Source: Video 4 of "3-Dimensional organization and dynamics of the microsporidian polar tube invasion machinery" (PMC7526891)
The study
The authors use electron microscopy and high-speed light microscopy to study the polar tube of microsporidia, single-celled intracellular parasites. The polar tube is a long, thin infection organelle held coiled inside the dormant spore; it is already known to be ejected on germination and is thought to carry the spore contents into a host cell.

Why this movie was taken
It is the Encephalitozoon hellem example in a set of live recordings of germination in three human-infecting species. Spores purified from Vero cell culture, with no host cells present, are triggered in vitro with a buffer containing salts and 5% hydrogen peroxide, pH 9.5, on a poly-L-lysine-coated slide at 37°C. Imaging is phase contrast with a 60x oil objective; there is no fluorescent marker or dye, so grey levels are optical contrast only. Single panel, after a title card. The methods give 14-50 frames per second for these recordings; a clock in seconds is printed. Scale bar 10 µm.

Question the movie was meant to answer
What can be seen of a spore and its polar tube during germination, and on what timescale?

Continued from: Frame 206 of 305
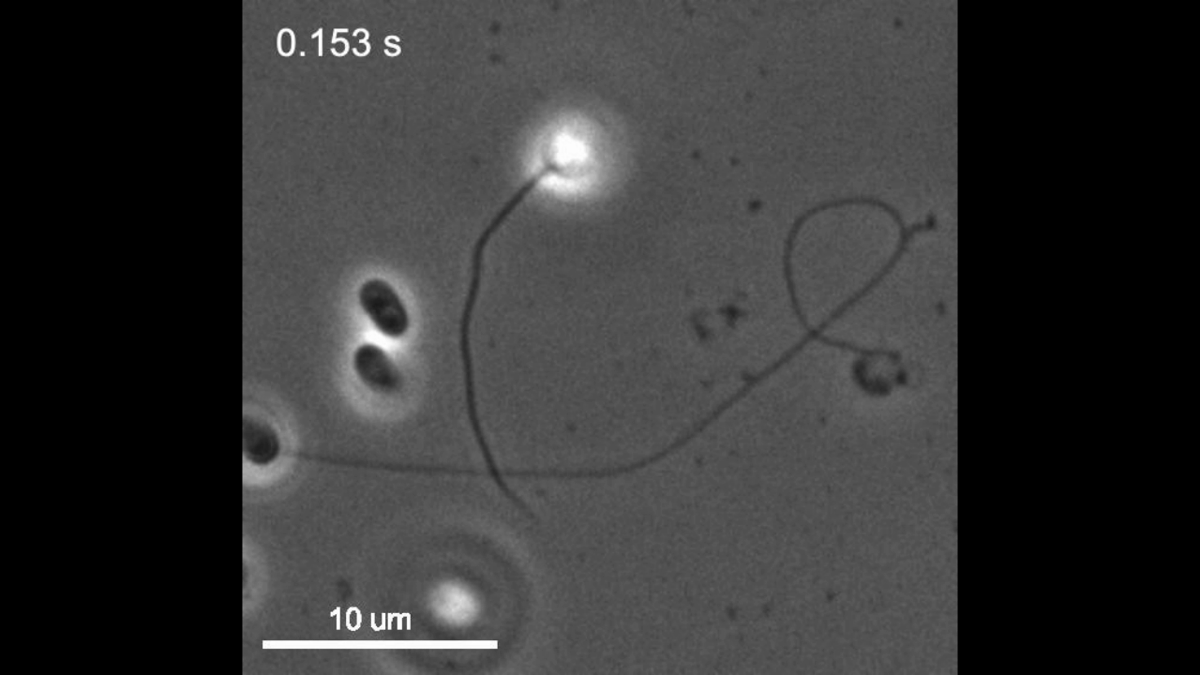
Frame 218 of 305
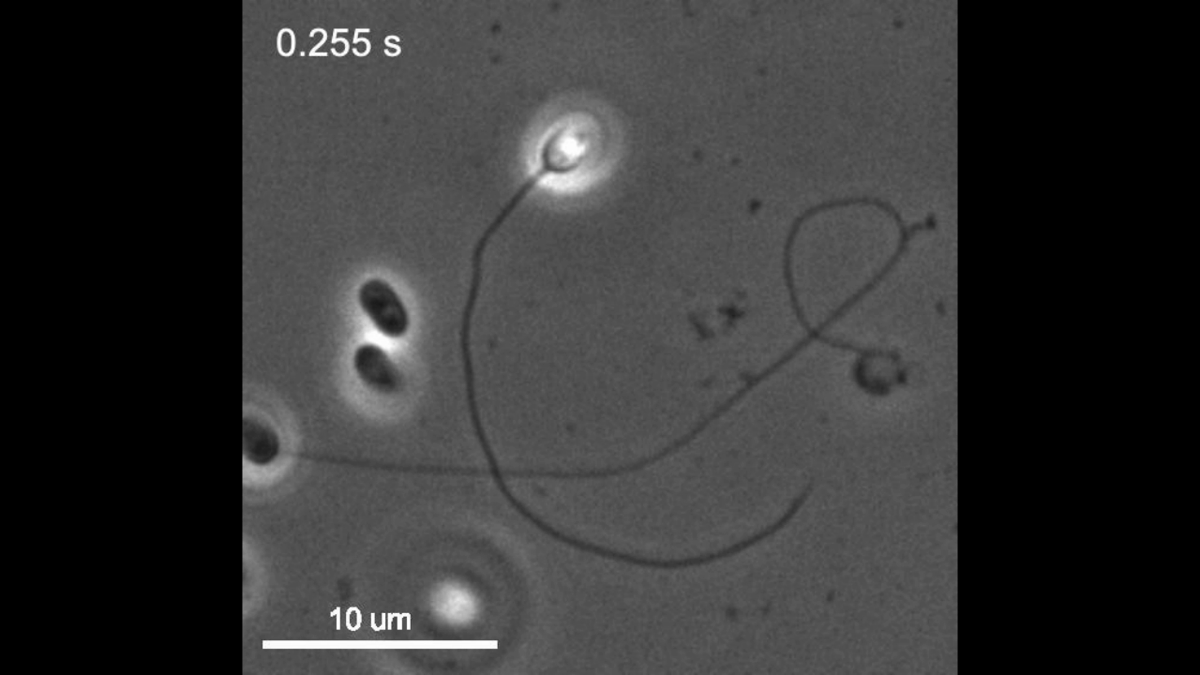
The spore is still driving out its polar tube, and the replay confirms the earlier path: about 17 µm, then 21 and 30 µm, uneven steps of roughly 85 and 180 µm/s. As before, new tube appears beyond a nearly fixed base.

This moment may be near the halfway point of eversion. If the tube turns inside out with its base anchored and its length constant, the unfired part must run forward inside the fired part. With a final length near 53 µm, the last stored coil would leave the spore at about 26-27 µm, so by 30 µm the inner tube should begin clearing the stretch beside the spore. That stretch does look slightly paler, but without a sharp boundary, so this is only suggestive. The constant-length assumption is also doubtful, because a fully extended tube is reported to be much longer than the stored filament; the same review places the start of sporoplasm transport at about half extension (PMC10381864).

The spore's outline emerges as an oval with the tube leaving one narrow end, supporting exit at the apical pole. Its core continues to lose refractility as the tube lengthens, with tipping perhaps contributing. No cargo is visible at the tip, and the neighbouring pair is unchanged.

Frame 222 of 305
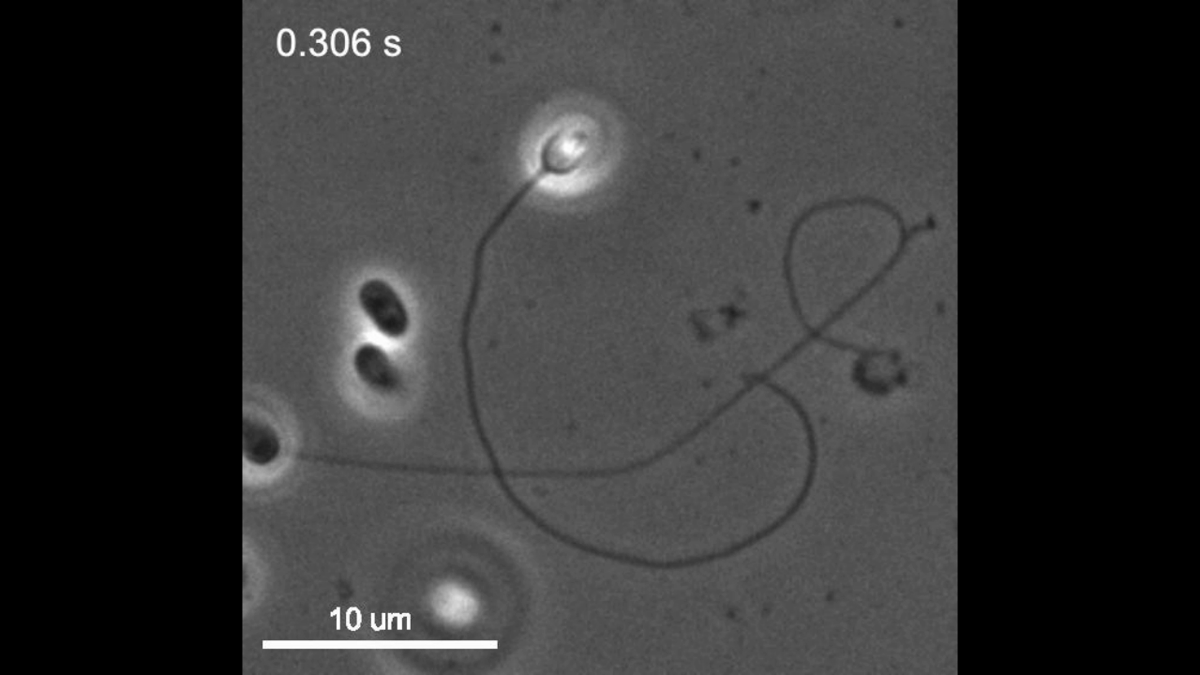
The spore is still extending its polar tube at its tip. Visible length grows from about 30 to 36 µm, roughly 120 µm/s, agreeing with the real-time pass. The arc already laid down keeps its path, again favouring eversion over pushing from the base.

The newest stretch bends with a radius near 3 µm, much tighter than the broad arc behind it. Residual curvature from coiling could contribute, though contact with the slide or the older tube is also possible. The apparent dark thickening where the tip meets the older tube is not cargo, because a speck was already there before the tip arrived.

The inner-tube idea predicts clearing over about the first 19 µm by now. The laid-down tube looks slightly thinner, but without a clear boundary at that distance, so that model remains untested here. The spore's core dims only modestly, and the neighbouring pair stays unchanged.

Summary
The E. hellem spore stores a long polar tube coiled inside a stiff wall and releases it when triggered, probably by osmotic pressure everting the tube. The spore, brightly refractile at first, showed no visible change through 0.102 s; by 0.153 s about 17 µm of tube was out. The tube then lengthened beyond an almost fixed base, reaching about 30 µm at 0.255 s, 41 µm at 0.357 s and 53 µm at 0.561 s, slowing toward the end. This favours eversion at the tip and rules out growth by synthesis. Over the same time the spore's interior went from bright to dark, almost completely by 0.510 s.

As extension ended, a small body appeared at the tip (0.561 s). It grew fast to about 1.25 µm mean diameter by 0.714-0.765 s, then more slowly to about 1.5 µm by 0.969 s. It is probably sporoplasm, delivered without a host cell to receive it. From the moment cargo appeared, the tube's visible path shortened by about 6 µm, roughly a tenth, and the tube paled unevenly; the tethered spore tipped or lifted and became ringed. The neighbouring pair was dark throughout and is probably already spent. The quarter-speed sequence replays the same germination.

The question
Largely answered for the tube. Extension starts between 0.102 and 0.153 s (frame 118), continues through frames 121-127 and ends near 0.561 s (frame 130), taking about 0.4-0.46 s. Apparent cargo exit follows, fast in frames 130-134 and slow through frame 140. Shortening runs from frame 131 to frame 141.

For the spore, loss of refractility is visible and timed: it accompanies extension (frames 118-129) and hardly changes during fast delivery (frames 130-134). In companion recordings of incomplete germination, spores darken although no cargo emerges. Darkening therefore reports firing, probably water entry and loss of tube, and does not time delivery. The later rings (from frame 135) probably reflect tilt or height. Rupture and the initial burst fall within one 51 ms interval. Cargo identity cannot be established without a label, and this is one germination.

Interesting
First, rapid flow through a narrow tube. The tip body gains about 1 µm³ within 0.2 s, more than twice the volume of a 53 µm tube if that is 0.1 µm wide. Cargo would then move at roughly 600 µm/s, or two to four times slower if the tube widens to 0.15-0.19 µm; cargo-filled tubes of Vairimorpha necatrix are wider than empty ones, up to about 0.19 µm (PMC10931468). The body may also swell after exit. Nuclear and membrane labels with kilohertz imaging, plus tube-width measurements, would test this.

Second, shortening and paling. The path falls from about 53 to 47 µm in 0.4 s, quickly at first, then slowly, then quickly again, while the immobile older tube measures the same length throughout. This fits contraction as the tube empties, and a companion recording of this species is described as showing segments contracting at different times. I am fairly confident; bending out of focus may add to it. Three-dimensional tracking of a labelled tube wall would tell how much is real.

Third, the fate of cargo without a host. The older tube ends in a body of similar or slightly larger size with a dark rim and paler centre, perhaps sporoplasm that has lost density or degraded. A companion E. hellem recording shows a delivered body enlarging and becoming uneven over seconds, which supports this, but confidence is low because the older body's history is unseen. Following one labelled sporoplasm for minutes, with a viability dye and different osmolarities, would test this.

